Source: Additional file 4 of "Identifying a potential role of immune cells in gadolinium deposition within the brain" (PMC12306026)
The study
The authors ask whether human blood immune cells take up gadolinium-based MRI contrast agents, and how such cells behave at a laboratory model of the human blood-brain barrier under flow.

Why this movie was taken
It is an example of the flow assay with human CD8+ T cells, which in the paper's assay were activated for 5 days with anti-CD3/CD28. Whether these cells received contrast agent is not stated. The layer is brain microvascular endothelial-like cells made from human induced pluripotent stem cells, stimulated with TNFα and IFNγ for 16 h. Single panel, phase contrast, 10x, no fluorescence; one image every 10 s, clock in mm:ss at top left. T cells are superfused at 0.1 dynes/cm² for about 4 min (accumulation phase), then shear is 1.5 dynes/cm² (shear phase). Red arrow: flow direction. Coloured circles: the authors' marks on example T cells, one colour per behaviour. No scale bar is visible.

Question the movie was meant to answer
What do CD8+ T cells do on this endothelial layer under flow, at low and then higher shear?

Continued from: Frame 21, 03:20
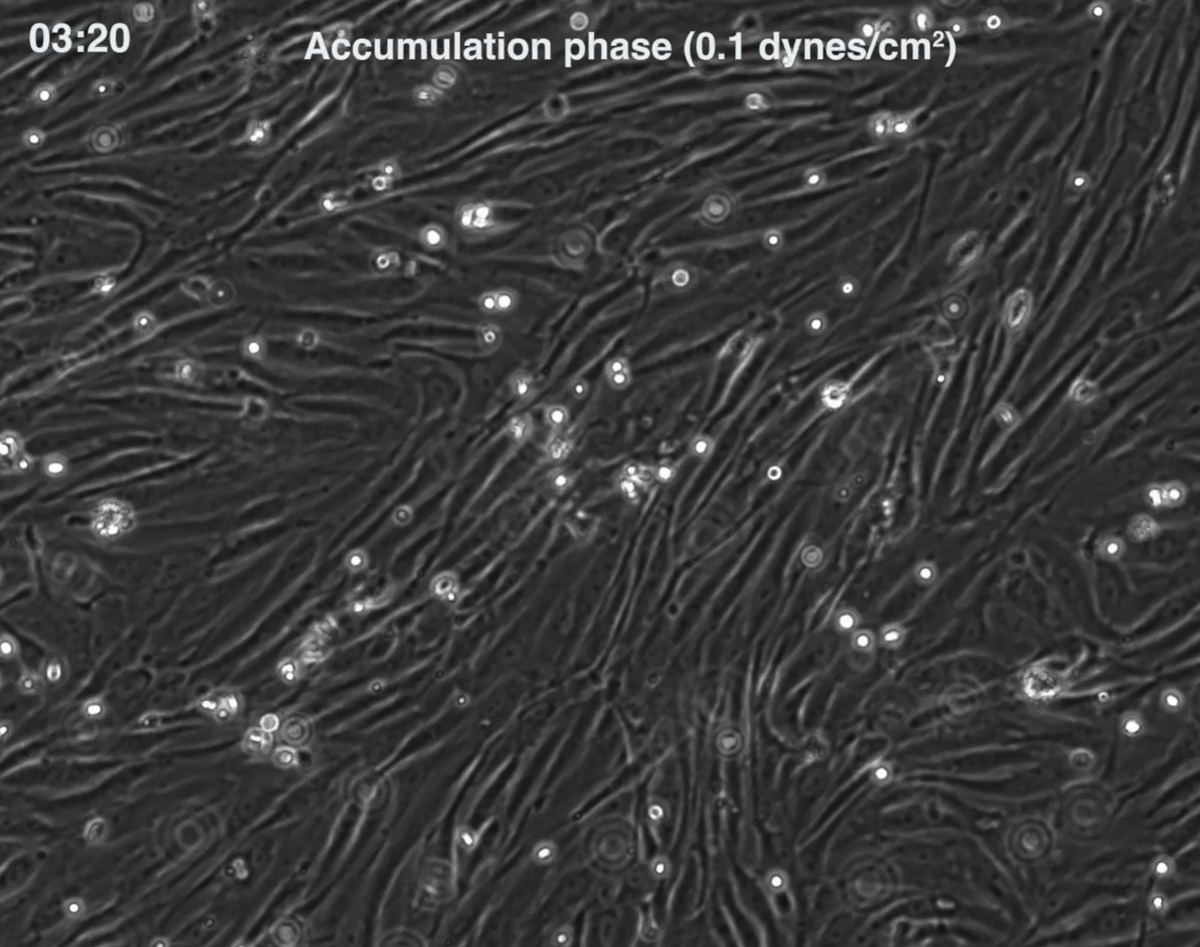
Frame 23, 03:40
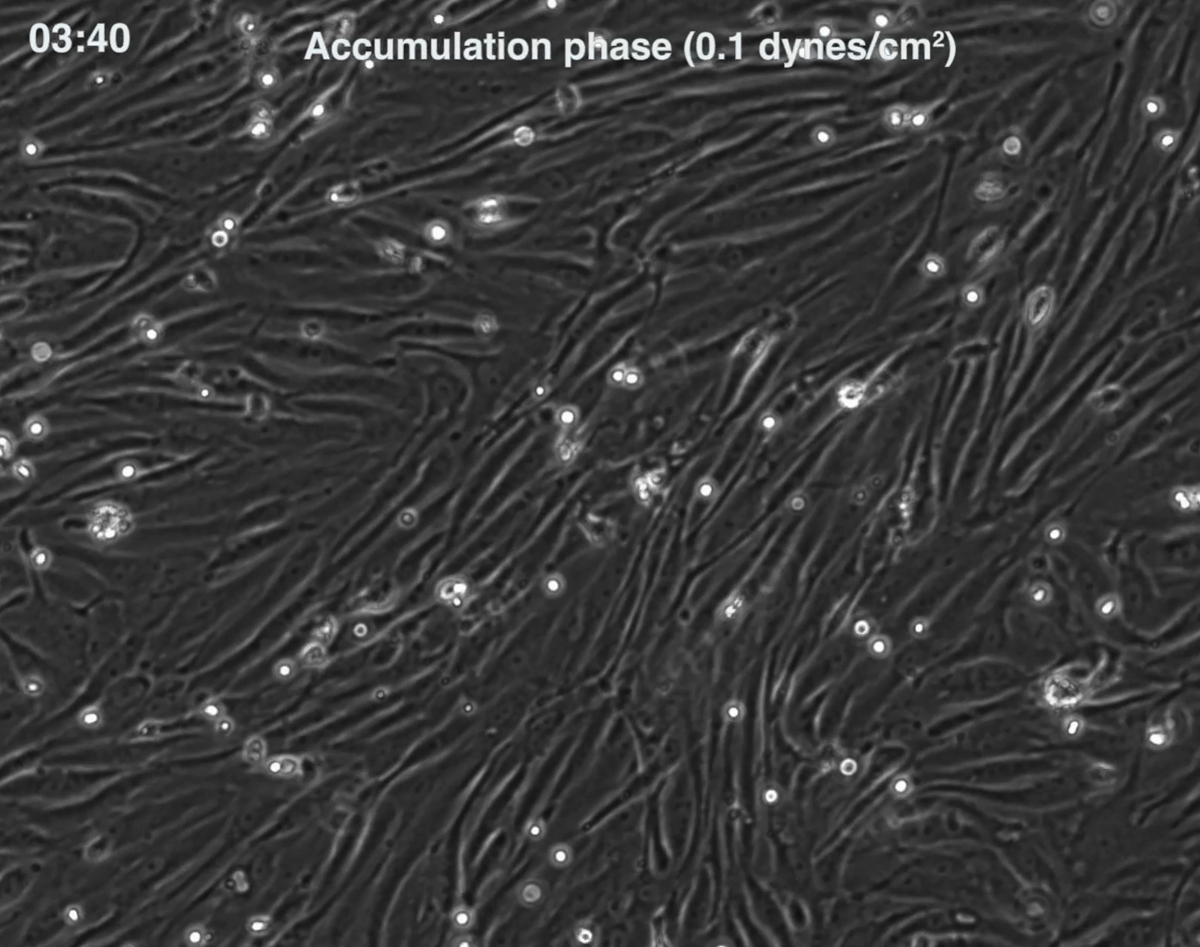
The CD8+ T cells keep sorting into a held fraction and a larger fraction that lets go, and one held cell is now crawling although shear is still low. The crawler is an early arrival on the left half that landed by 01:20 and flattened to a dull ring. By 03:40 it has moved about one and a half cell diameters in steps in one direction, mostly against the flow. Drag cannot explain that, so actin-driven movement over renewed integrin bonds is the likely cause.

Arrest persists but has not clearly accelerated: 16 of 70 cells keep their place between 03:30 and 03:40. Several single cells stay beside the same endothelial neighbours from 03:20 to 03:40, including the one low on the right half, as does a pair high on the layer. The row of three low on the left half also holds, with its last two members flattened. Such separate, lasting contacts fit several bonds per cell.

Weaker contacts fail. The cells gathered around the bodies near the centre have largely dispersed, and sites elsewhere empty and refill within 10 to 20 s, so some apparent arrests are again replacement.

Fewer blurred rings suggest that fewer cells remain suspended. No crossing is clear, and the endothelium remains continuous.

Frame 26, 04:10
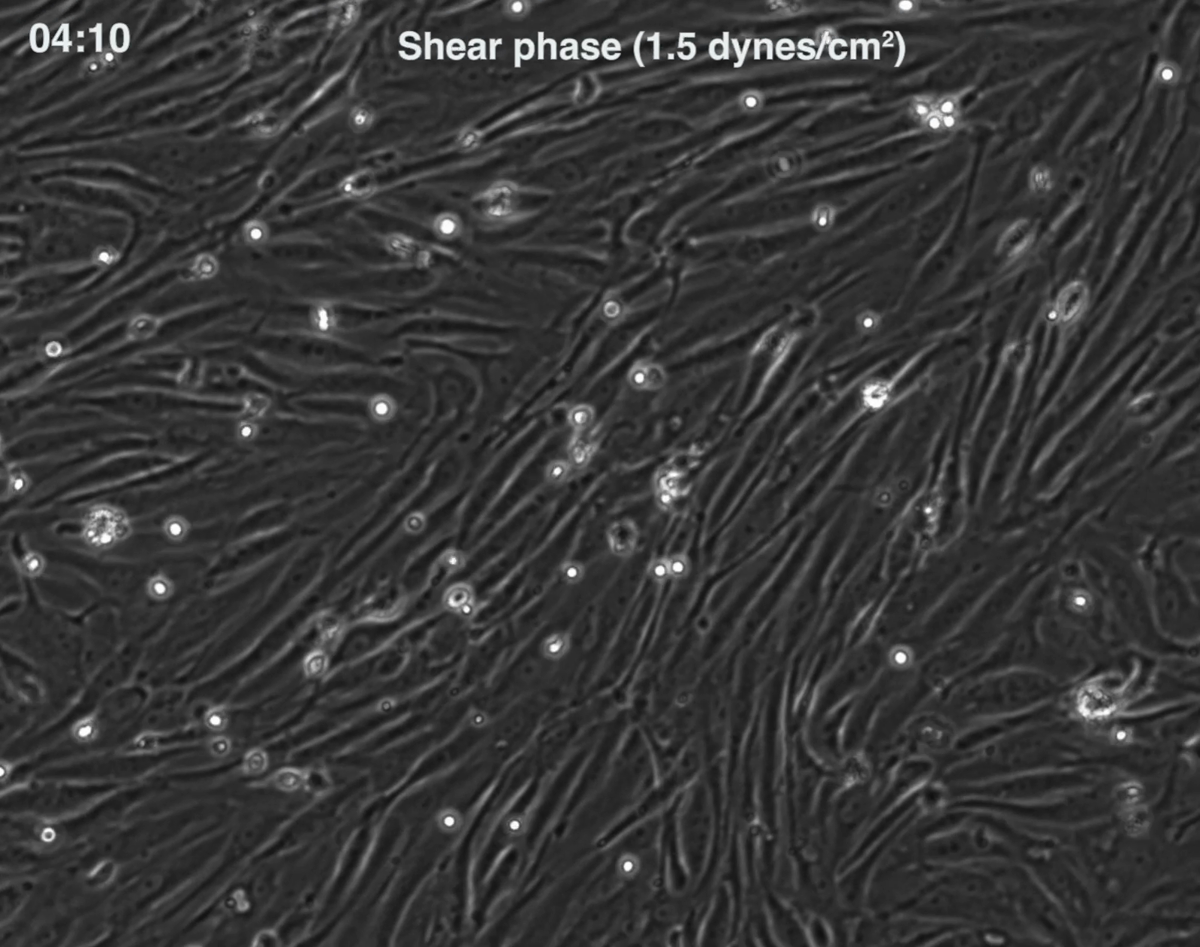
The test of bond strength is only beginning: the label changes to 1.5 dynes/cm² at 04:00, yet the CD8+ T cells show no wholesale washout. Several single cells hold their endothelial neighbours from 03:40 to 04:10, including one beside the elongated body high on the left half and one low on the right half. Of the cells in view, 20 of 54 keep their place between 04:00 and 04:10. Many looser contacts are gone by 04:10, but similar turnover preceded the label, so the loss cannot be assigned to shear.

Round cells still appear at new sites at 04:10 without the streaking seen at about 00:50. The flow at the wall has therefore probably not yet fully risen, making survival so far weak evidence of shear resistance.

The pair high on the layer has become a cluster of at least four by 04:00 and persists, perhaps because held cells catch neighbours. In the central pair, one member has dimmed to a ring, and the first held central cell is now a broad, dark-centred ring; both fit spreading. The crawling cell on the left half keeps advancing against and across the flow, though a passing pair covers it at 04:10. No crossing is clear, and the endothelium remains continuous.

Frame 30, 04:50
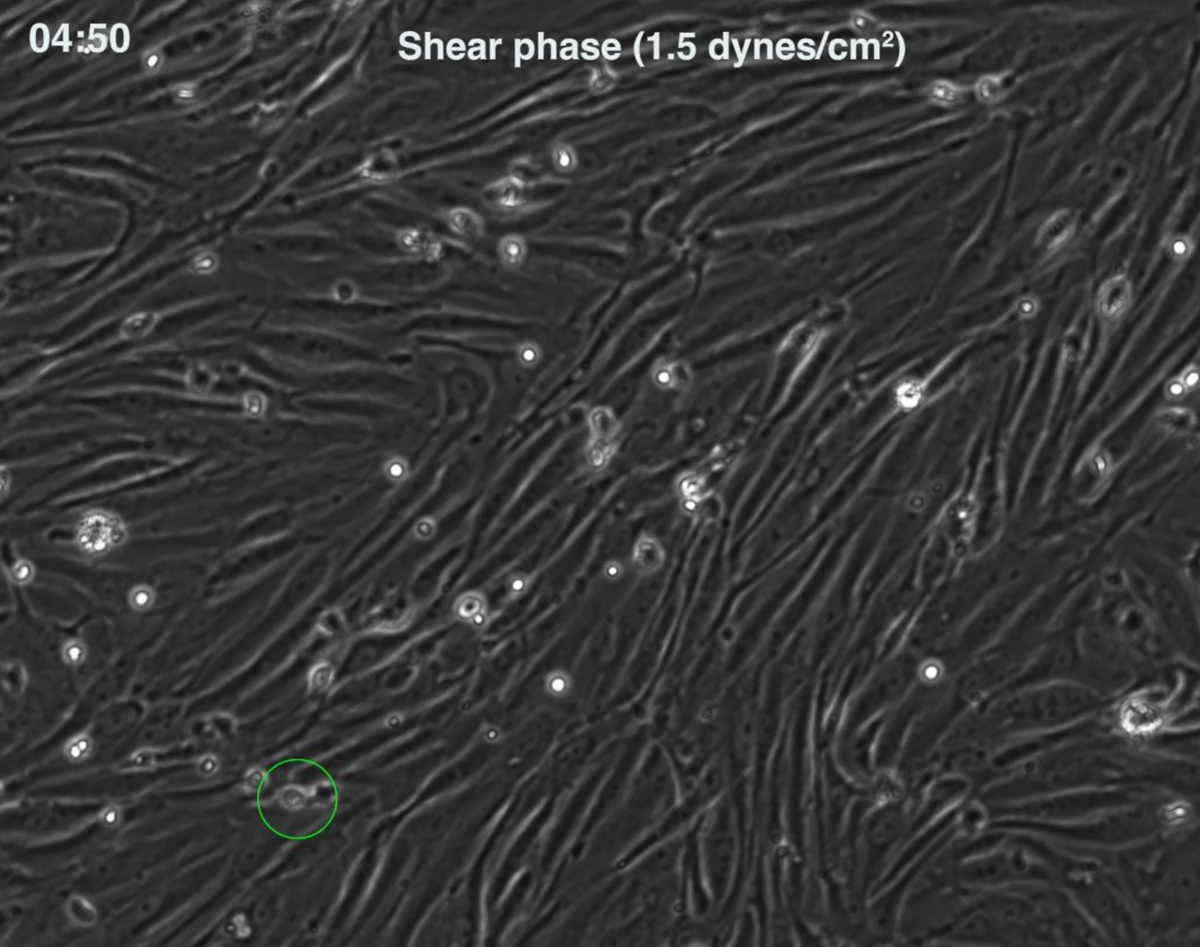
The CD8+ T cell population is thinning, and a growing share of what remains is firmly held: 30 of 48 cells keep their place between 04:40 and 04:50, against 20 of 46 at 04:10. Loss of loose cells and lasting arrest both contribute. Some cells that stay also change shape. The cell beside the elongated body high on the left half is a bright sphere until 04:30, then fades to a dull ring by 04:50 at the same place. This loss of phase brightness fits the cell spreading on the endothelium, probably as integrin bonds engage its actin cytoskeleton, better than replacement does.

The high cluster of at least four has shed members, leaving two by 04:30; these then dim and lie slightly farther apart, which fits spreading. The central pair, one round and bright and one dull, still holds. Meanwhile the crawling ring on the left half continues steadily and has now travelled about three to four cell diameters since landing, upstream and across the flow.

The cell the authors circle from 04:40 occupies a site held since about 01:50, in the row of three, so its arrest came long before the shear label; crossing is not demonstrated. Round cells still appear at new sites without obvious streaks, so full shear is probably not established. The endothelium remains continuous.

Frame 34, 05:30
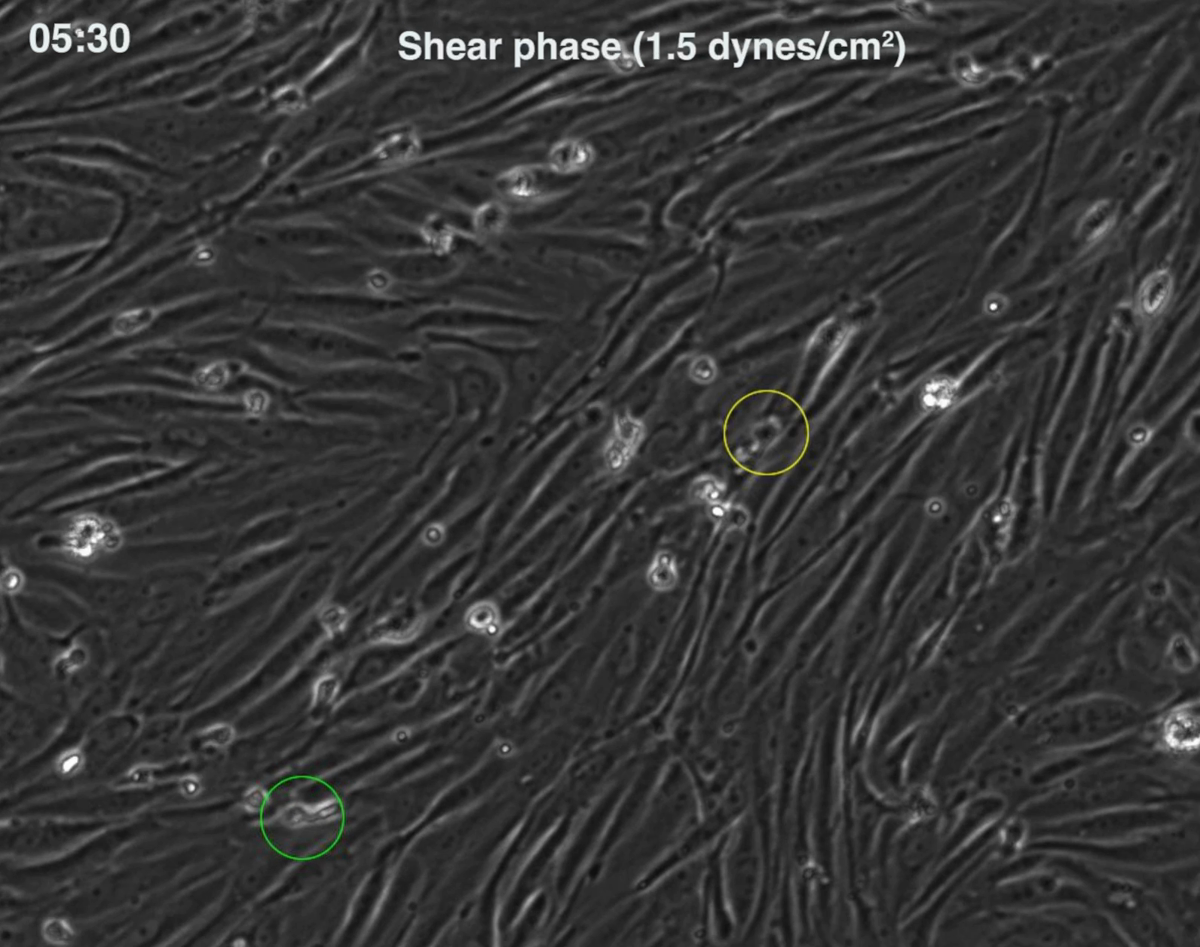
The full shear now probably reaches the wall, sorting the CD8+ T cells by bond strength. Between 05:00 and 05:10 most bright, round cells vanish from the layer, and horizontal streaks mark cells swept along by flow. Cells that fail to keep their place fall from about 16 at 05:00 to about 4 at 05:20, while 38 of 42 then hold. The delay after the label fits the earlier suspicion that shear had not yet risen.

The survivors are mostly dim, irregular cells, many of which had flattened before this. In a central pair the round, bright member is gone by 05:20, while its dull neighbour holds. A bright cell in the high left group withstands the onset, then broadens and dims by 05:30. Spreading probably adds integrin bonds, anchors them to actin and lowers drag.

Crawling continues through the rise in shear. The ring on the left half keeps moving against and across the flow. A second T cell, beside an elongated body near the right edge, advances steadily along the endothelial axis across the flow from 04:50 to 05:30. Drag alone would push both along the flow.

The newly circled cell near the central clump looks dark-centred and thin-rimmed, consistent with flattening; crossing is unproven in either circled cell. The endothelium remains continuous.

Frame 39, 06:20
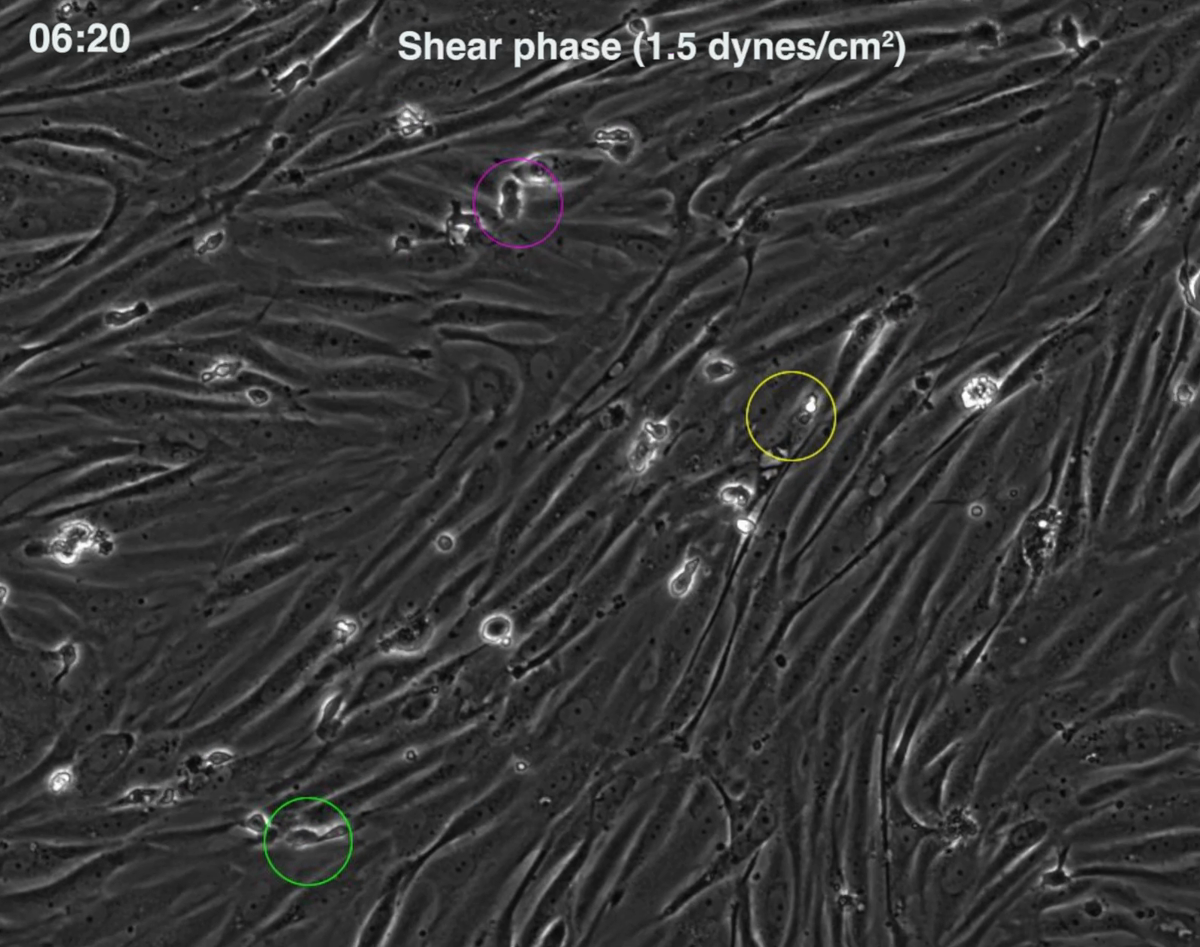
The CD8+ T cells that survived the rise in shear are now polarizing, and at least two are crawling. The crawler near the right edge keeps advancing along the endothelial axis, across the flow, in steps between every image, and it changes from round to irregular. The earlier crawler on the left half is still moving against and across the flow and is a dark body with short processes by 06:00. These steady paths are probably driven by actin at the front and integrin bonds renewed beneath the cell.

Other survivors are elongated by 06:20, including cells in the high group and one below the central clump, with no further mass detachment. The abrupt sharpening at 06:00 is refocusing, so shapes before and after compare poorly.

The circled cell near the central clump elongates and shifts slightly along the aligned bundle. Between 06:00 and 06:10, after refocusing, a bright spot appears at its leading end. This could be a raised protrusion, a bleb or part of a crossing cell. The newly circled cell in the high group, which arrested by 03:20 and spread at 04:50, is dark and elongated. That is compatible with spreading or partial crossing; neither cell proves passage.

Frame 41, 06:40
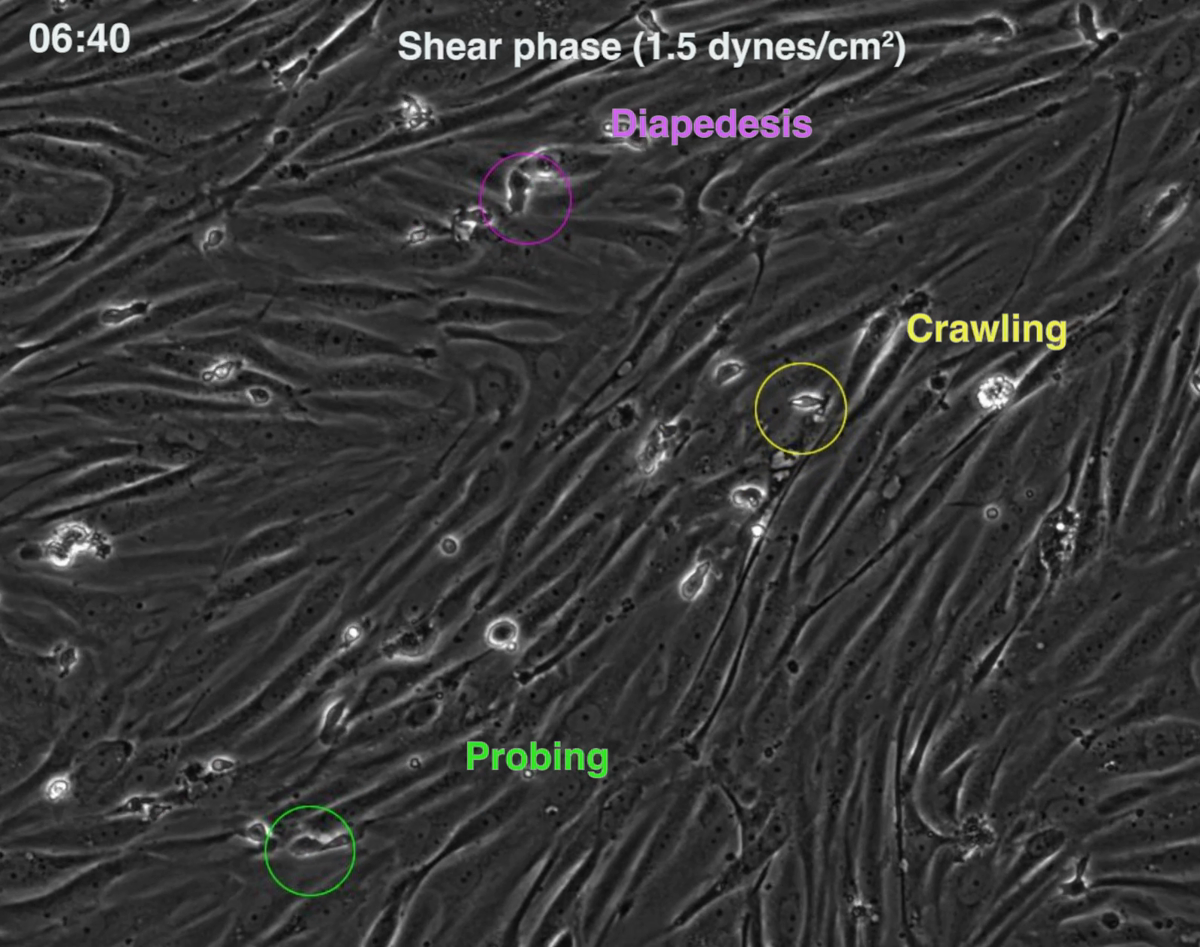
The T cells that withstood the shear are now behaving differently from one another, and the authors label three of these behaviours. The "crawling" cell near the central debris reshapes fastest. Its bright spot is gone by 06:30, replaced by a broad, ruffled edge, and by 06:40 the cell is a tapered body pointing across the endothelial bundle, with a small knob behind. This suggests that actin has retracted one protrusion and built another, turning the cell. It makes the spot more likely a transient bleb or raised protrusion than a sign of crossing. The cell's net travel here is small.

The "probing" cell low on the left half alters its outline but keeps its place, perhaps testing for a permissive site. The "diapedesis" cell stays dark and elongated beside a bright edge, which fits partial passage, but no stepwise disappearance beneath the endothelium is visible yet.

Below the central cells, a two-lobed body flattens further, while another held cell stays round. No mass detachment follows, and the earlier crawler is leaving view at the right edge.

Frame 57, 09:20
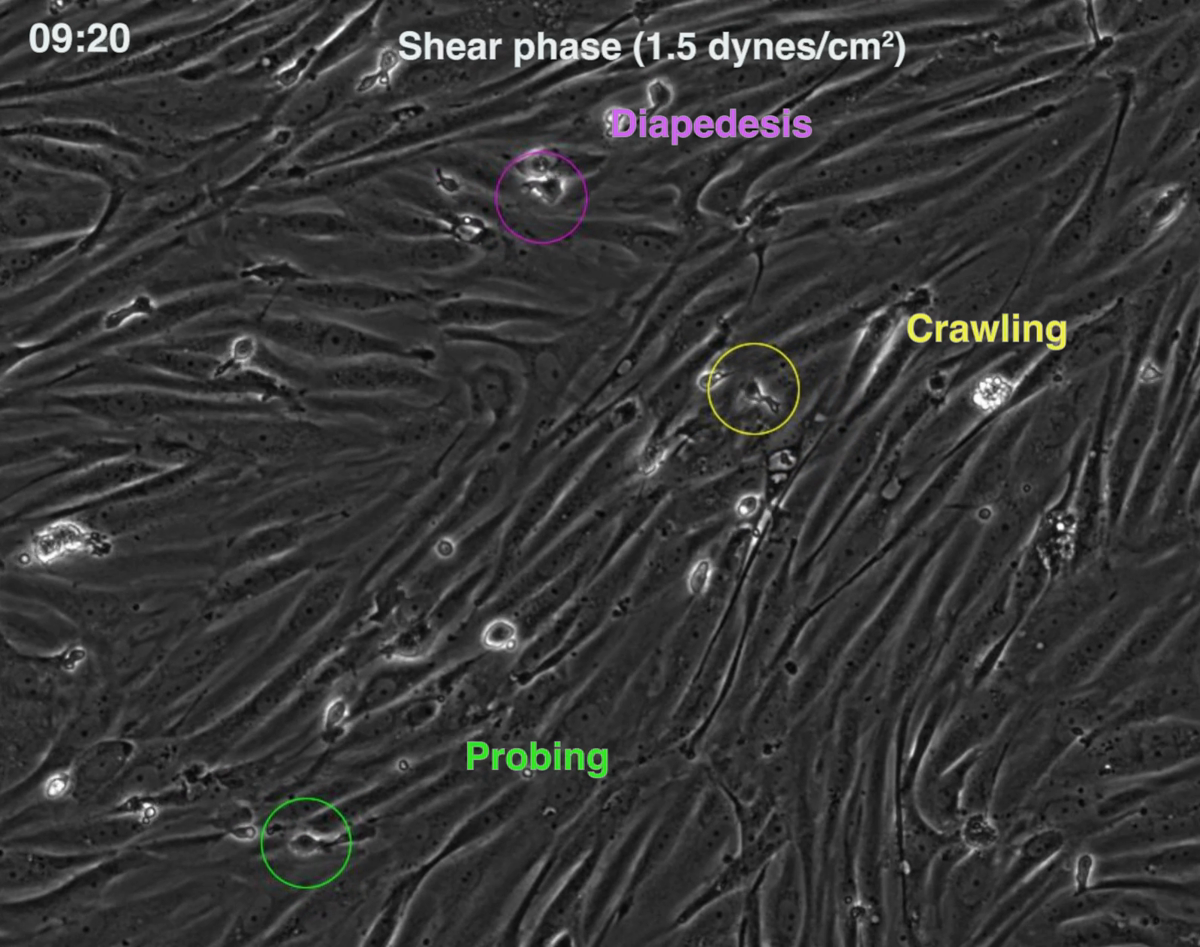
The CD8+ T cells are now patrolling the endothelium, and one unmarked cell gives the clearest sign of crossing so far. On the left half, a bright-ringed T cell shrinks in place from about 06:50 while a dark, rimless front spreads beside it; by 09:20 only a small bright spot remains above a larger dark body. A bright part shrinking as a dark part grows fits stepwise passage through the layer. In the same type of assay, phase-bright T cells crawl on top of the endothelium and phase-dark ones beneath it [PMC3560242]. No junction or membrane is labelled, so this is inference.

The circled crawler travels steadily, rounded body first with a narrow tail trailing, by roughly one to two cell lengths; this polarity fits an actin-driven front and a contracting rear. The "diapedesis" cell shifts slightly the opposite way along the flow axis, so uniform drag cannot explain both movements.

The "diapedesis" cell changes from an elongated body to a broad, irregular dark one, still partly bright-edged, against a rounded endothelial body that was there from the start. This fits partial passage, but flattening on top could look similar. A nearby unmarked T cell first crosses the flow axis, darkening and becoming irregular between 08:00 and 08:30, then turns.

The "probing" cell keeps reshaping in place, and one central cell stays round and bright. At the right edge a cell moves back into view, possibly the earlier crawler reversing.

